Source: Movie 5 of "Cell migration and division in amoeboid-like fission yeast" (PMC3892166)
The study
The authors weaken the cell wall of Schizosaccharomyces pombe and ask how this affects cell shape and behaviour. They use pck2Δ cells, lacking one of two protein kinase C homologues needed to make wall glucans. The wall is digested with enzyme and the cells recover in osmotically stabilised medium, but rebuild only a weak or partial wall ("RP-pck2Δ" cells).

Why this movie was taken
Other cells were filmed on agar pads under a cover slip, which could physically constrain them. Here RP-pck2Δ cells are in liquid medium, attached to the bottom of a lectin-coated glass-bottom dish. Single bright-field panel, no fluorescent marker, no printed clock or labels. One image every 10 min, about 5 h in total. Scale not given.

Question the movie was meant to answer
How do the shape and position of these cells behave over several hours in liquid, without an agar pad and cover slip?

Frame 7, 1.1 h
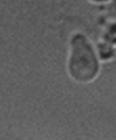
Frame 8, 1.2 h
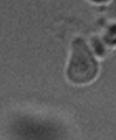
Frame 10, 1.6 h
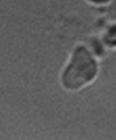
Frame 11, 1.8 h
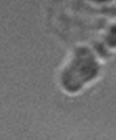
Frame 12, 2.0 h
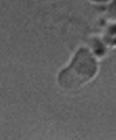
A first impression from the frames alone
A new protrusion starts about when the previous compartment has emptied. Seen: the turning lobe starts at frames 9 to 11, when the tail tip has nearly reached the former first waist. The bleb starts at frames 23 to 25, when the rear has cleared the second shoulder and the body is nearly round. The tail almost pauses while the second lobe is initiated (frames 10 to 12). Inference: while a soft compartment is filling, pressure may be relieved there. Once everything has entered it and rounded up, tension could rise until the casing yields elsewhere. That would give a cycle without a dedicated timer. There are only two transitions in one cell.

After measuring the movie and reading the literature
Next bulge does not wait for full emptying
In this one crawling wall-weakened yeast cell both new bulges started with the old wall casing nearly empty, the second 40 to 50 minutes late, but in 3 of 7 follow-on bulges that could be scored across the paper's material the old compartment was still full, so emptying is not required.

The mechanism cannot be tested here: there is no wall marker, no tension readout and only one travelling cell in liquid. What can be tested is whether a new bulge needs the old casing to be empty. Among follow-on bulges I could score, 3 of 7 began with the old compartment still full, so it does not.

Fission yeast with a weak wall crawl by squeezing out of one casing into a new bulge. In this movie the first reader's timing is partly right. The share of the cell left behind the first neck falls from 47% at frame 3 to 6% at frame 8 and zero at frame 9, and the turning lobe pushes out at about frames 8-10. The tail nearly stops in frames 10-12 (0.75 px per frame, about 4.5 before and 7.4 later). The second compartment is empty by frames 19-20, but the bleb appears at frames 23-24, 40-50 minutes later, while the outline shrinks (thickness unknown). Both onsets therefore agree in order, 2 of 2, but only one is prompt. The first is a broad, one-sided lobe and may not be a new rupture.

Elsewhere the proposed trigger fails. In the agar-pad movie a side bleb carries a second bleb at frame 37 while the mother is nearly full. In the division movie a second protrusion arises at frame 6 beside a full mother, although the first may already have pinched off. In the paper's Fig. 6 a second protrusion starts at the opposite end before the first is marked as retracting. Two further agar-pad events follow emptying or separation, but about 4.5 and 1.5 hours late. These were scored by eye in movies the authors selected, and three other events were too unclear to score. The counterexamples are side, opposite-end or dividing protrusions, so a weak bias in one-axis travel is not excluded. Chance is also possible, since this cell's rear is nearly empty for much of the movie.

The start-stop cycle is already in the paper. Its Fig. 2B shows front speed low near new protrusions and rising afterwards. The text describes expansion then rear detachment, new protrusions on earlier ones, and wall rupture and repair, and Fig. S2 a minimum size. It does not measure what remains in the old casing at onset, and no figure shows the liquid-dish experiment.

My inference is that local wall strength sets onset and retraction lags expansion, at about 55%. Pressure sharing between consecutive blebs is known in animal cells. The description is ordinary and the emptying trigger is unsupported.

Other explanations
1. Emptying or rounding raises tension and triggers the next protrusion (the first reader). For: 2 of 2 onsets here at 0-11% residue, and 4 of 7 overall with an empty or separated compartment. Against: 3 of 7 with it full, and 3 of the 4 agreeing events late. As a strict trigger about 5%; as a weak bias in cells travelling along one axis about 20%, untested.

2. Size threshold. Fig. S2 shows protrusion after growth to a minimum perimeter. Against it here: projected area falls before the bleb, though thickness is unknown. About 10% for later cycles.

3. Fixed timer. Lobe onset to bleb here is 14-16 frames (about 2.3-2.7 h); Movie 4 main-cell onsets at frames 5, 16 and 35 give 5.5 and 9.5 h. Irregular between and within cells. About 3%.

4. Coincidence. The rear is nearly empty in frames 8-10 and 18-29, a large part of the movie, so 2 of 2 could arise by chance. Cannot be excluded.

5. Transition 1 is steering or deformation of the same soft lobe beside a neighbouring object, not a new rupture. Broad and one-sided, unlike the narrow bleb. About 30%; if true, only one transition remains.

These overlap (4 and 5 concern the evidence, not the mechanism), so the figures need not sum to 100%.

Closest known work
Nearest: PMC3892166 (opened, the source). Same cells and same cycle of protrusion, rear retraction and new protrusion, attributed to rupture and repair. What is left as new is only the residue-at-onset measurement in one cell (two transitions).

PMC9337749 (opened, selected passages): review of animal blebs; individual bleb volume fell when consecutive blebs formed, the same pressure-sharing idea in an actomyosin cortex, with no casing to empty.

PMC5532237 (search abstract only, not opened): geometry and membrane tension predict bleb sites in Dictyostelium; site, not timing. PMC4244569 (search abstract only, not opened): wall-free bacteria proliferate by blebbing; no emptying trigger in the abstract.

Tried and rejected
Moving the neck lines by +/-4 px did not change the order of events. Solidity as an onset measure was too noisy (0.89-0.97, no clear step). Outlines at frames 21-22 and 25-29 catch the defocused lower rim or bleb, so front advance there was not used; bleb onset came from local contrast, which focus changes can also alter. Movie 4 texture segmentation could not split the mother from attached blebs; 'about 80% still in the mother' at frame 37 is only the frame-34 silhouette (2588 px) over the frame-37 total (3246 px), supported by eye. The Movie 10 file (s11) shows no casing. A size trigger was tested by area and no growth was found, with thickness unknown. The tests suggested by the first reader (many cells, osmotic upshift) cannot be run on these files.

